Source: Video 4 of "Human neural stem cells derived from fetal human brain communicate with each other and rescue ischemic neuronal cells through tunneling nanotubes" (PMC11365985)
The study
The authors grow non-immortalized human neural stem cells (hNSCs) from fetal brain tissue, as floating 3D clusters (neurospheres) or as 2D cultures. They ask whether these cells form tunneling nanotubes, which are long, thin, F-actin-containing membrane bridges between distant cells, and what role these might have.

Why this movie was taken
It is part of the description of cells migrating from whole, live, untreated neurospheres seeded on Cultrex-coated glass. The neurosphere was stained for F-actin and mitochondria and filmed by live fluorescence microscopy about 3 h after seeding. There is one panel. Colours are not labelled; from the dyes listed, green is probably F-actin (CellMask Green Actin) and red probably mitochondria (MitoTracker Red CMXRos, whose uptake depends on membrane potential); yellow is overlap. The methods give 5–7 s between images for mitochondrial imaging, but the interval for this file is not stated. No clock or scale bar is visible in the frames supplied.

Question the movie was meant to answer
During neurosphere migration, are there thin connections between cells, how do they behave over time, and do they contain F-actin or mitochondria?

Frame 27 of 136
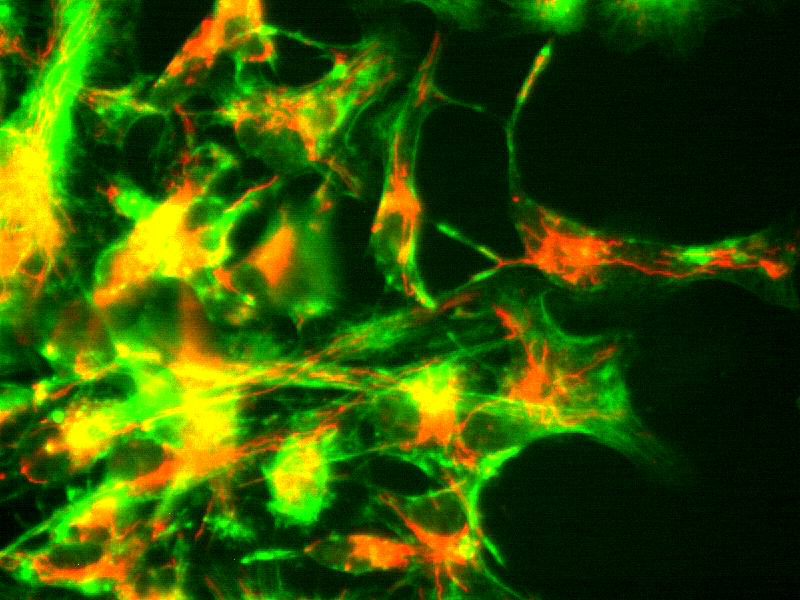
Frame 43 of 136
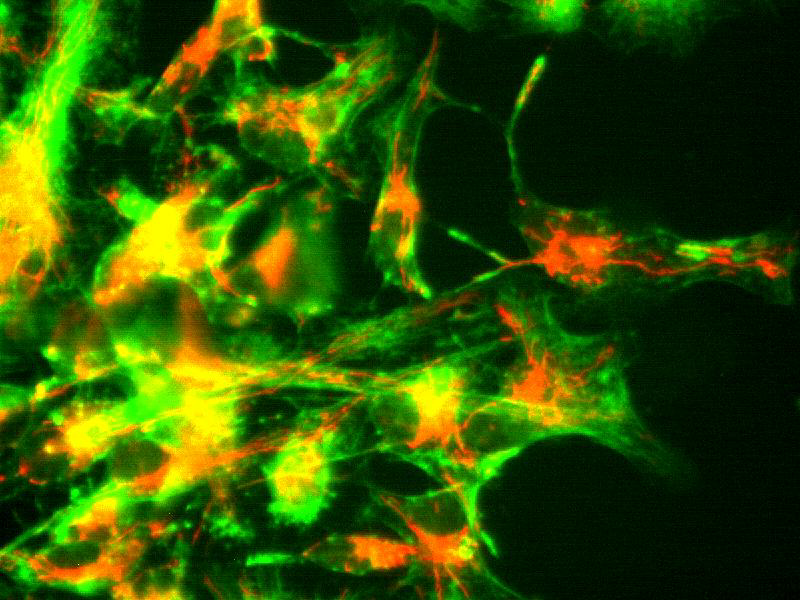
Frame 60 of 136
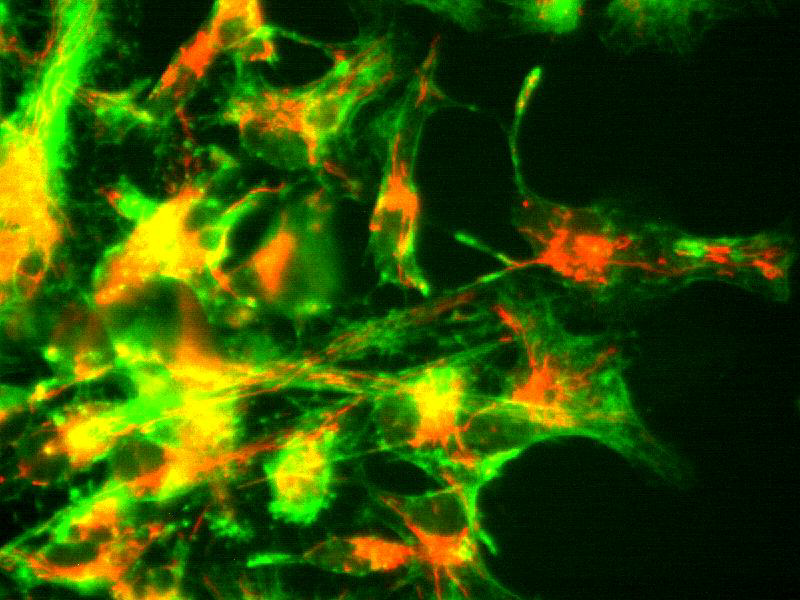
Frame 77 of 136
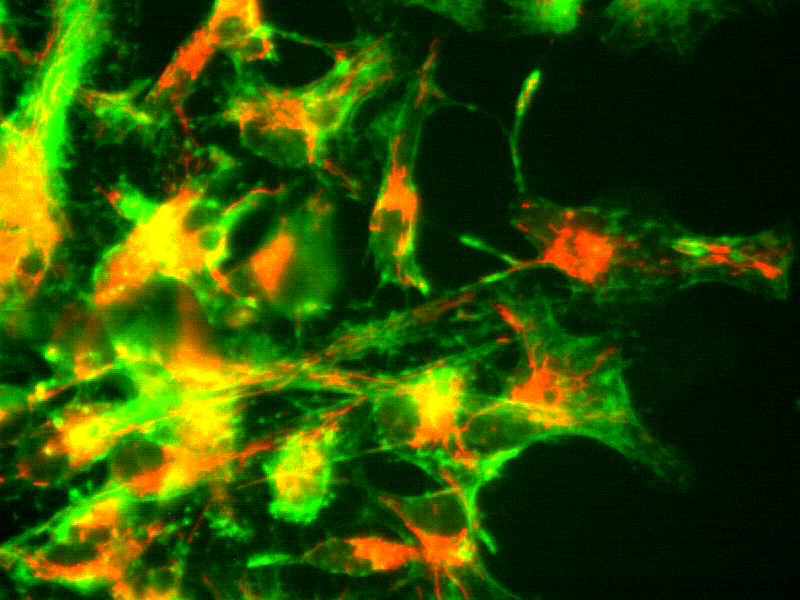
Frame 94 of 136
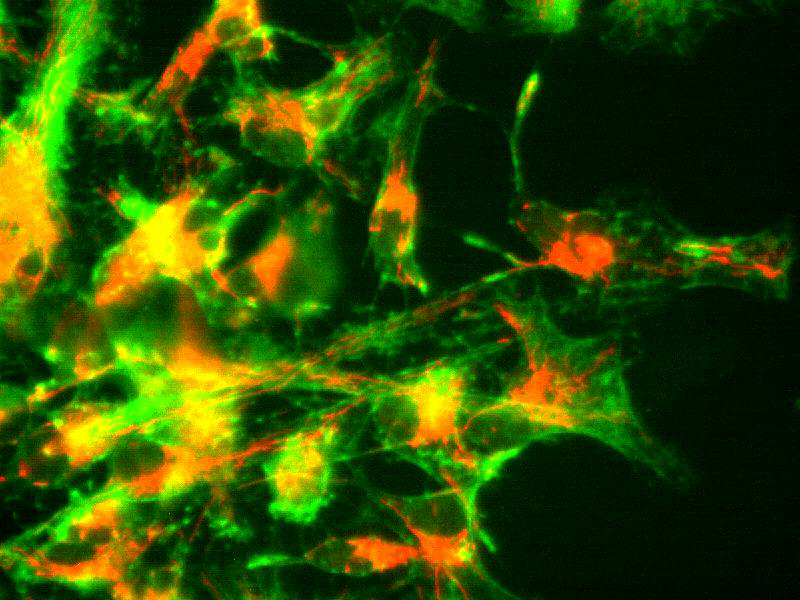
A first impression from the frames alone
Many cells change state together: movement slows, smooth actin turns punctate, mitochondria thin or cluster. Seen: over about the same interval the outermost cell stops and its mitochondria compact, the flattened cell loses its arc and its distal veil becomes shorter and mottled, the elongated neighbour's foot withdraws, and smooth F-actin turns punctate across the field. The notes treat these as events in one cell. Established: repeated excitation of potential-dependent dyes can stress mitochondria, and actin dyes can perturb or redistribute. Inference: a shared cause is possible, such as light or dye stress, cooling or medium change, a focus shift, or mechanical coupling through the links. It matters because the stability of the links late in the movie could be an effect of imaging rather than normal hNSC behaviour.

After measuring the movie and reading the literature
One filmed field of stem cells gradually stills
In one recording of migrating human neural stem cells, movement fades almost everywhere in view and in several places the actin turns into dots or fine lines; the cause is untested, with imaging stress the leading guess, so links that persist late in the movie should not be read as normal stability.

What decides the cause is missing: there is no unexposed field, dye-free film, light-dose series or temperature record, and the one test possible here, whether brighter areas stop earlier, came out negative (74 tiles, rho -0.05 to -0.12). What follows is therefore a firm observation from one recording with an open cause.

The movie asks whether thin links between migrating neural stem cells are dynamic. Over its length, the field itself nearly comes to rest. After removing drift, change over ten frames falls from 0.19 to 0.01 in actin, 0.24 to 0.03 in mitochondria and 0.20 to 0.01 in phase contrast. Phase is Video 1 of the same field and does not depend on dye brightness, so bleaching cannot account for it. Change drops below a third in 124 of 129 actin tiles, 121 of 128 phase tiles and 97 of 116 mitochondrial tiles. Fine contrast is kept, against gross defocus.

The first reader's synchronous switch is not there. Decline begins in the first frames and areas slow at different times, with middle-half half-times of frames 27-51 in actin and 30-57 in phase. Actin dots rise lastingly in 4 of 6 regions; the flattened tip rises only briefly and the elongated foot not at all. Mitochondria do not compact generally: of three cell bodies, only the outermost loses area.

Videos 1-3 are the same recording and so no replication. Videos 5 and 8 do not come to rest, but they are weak controls: 2D culture, other dyes, Video 5 itself slows by half, and the Video 8 number includes its clock.

My leading explanation, at about 45%, is imaging stress in cells carrying CellMask Green Actin and CMXRos. Light arrests motion in other labelled cells, but in a check actin-dye cytoskeletal dynamics were unaffected, and the authors report low light in a controlled chamber. Handling effects (22%) and normal slowing and spreading (20%) remain serious rivals.

The passages and Fig. 2 panels examined do not mention the slowdown. Light-induced arrest is well known; only this hNSC example would be added, if the cause were shown. The practical point is that link persistence late in Video 4 is measured in a field that has nearly stopped moving. A neighbouring unexposed field, or varied light dose, would settle it.

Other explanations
1. Handling or environment (cooling, pH, settling after mounting), about 22%. For: early stage drift, field-wide effect. Against: most drift is over by frame 28, before median half-times of 35-45; chamber reported at 37 C, 5% CO2. Temperature not logged, so untested.
2. Normal slowing and spreading about 3 h after seeding, about 20%. For: the outermost cell spreads and adhesion dots or retraction fibres are ordinary; Video 5 also slows by half; staggered timing fits. Against: 121/128 phase tiles end near stillness. No later or unexposed film to test it.
3. Technical (focus, bleaching, drift, changed frame interval), about 6%. Against: phase shows it, contrast kept, drift corrected, stage drift and cell change decay on different time courses. A changed interval cannot be fully excluded.
4. Mechanical coupling, signalling through links or other causes, about 7%. Timing vs x and y rho 0.19 and -0.19, p > 0.1: no simple wave. Coupling itself untested.

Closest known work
Nearest opened: PMC12781066 (matched passages). Illumination-generated ROS arrests fenestration dynamics and cell movement in dye-labelled endothelial cells, and NAC preserves dynamics. Same: labelled cells stop moving under imaging. Differs: cell type, super-resolution light, cause tested there, and CellMask Actin cytoskeletal dynamics were unchanged. Left as new here: only the description of the slowdown with regional actin dots in one hNSC recording, cause untested.
PMC8718804 (opened, matched passages): high blue-light intensity slows PC3 cells, lower intensity speeds them. Differs: GFP cells, 24 h.
PMC10818370 (opened, abstract passages only): light changes spherical beta-actin structures in fibroblasts; there photodynamic treatment disintegrated them and near-infrared increased them, so it does not directly support my reading.
PMC6009383 (not opened; abstract): CMXRos as photosensitiser in 143B cells.
PMC8161535, PMC10917768 and PMC13030966: not opened, abstracts only; probe phototoxicity and MitoTracker limits.

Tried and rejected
Onset at frame 27: rejected, decline starts at once. General mitochondrial thinning or clustering: not supported, 1 of 3 bodies loses area and spread is unchanged in it. Puncta everywhere: rejected, lasting rise in 4 of 6 regions. Defocus or bleaching as cause of apparent slowing: disfavoured by phase and kept contrast. Dye load or centre distance predicting earlier arrest: no correlation in 74 tiles. Directional wave: not significant. Bulb-tip tracking failed (jumped to crop edge), not used. The Video 8 rate is contaminated by the clock, not used as a clean control.

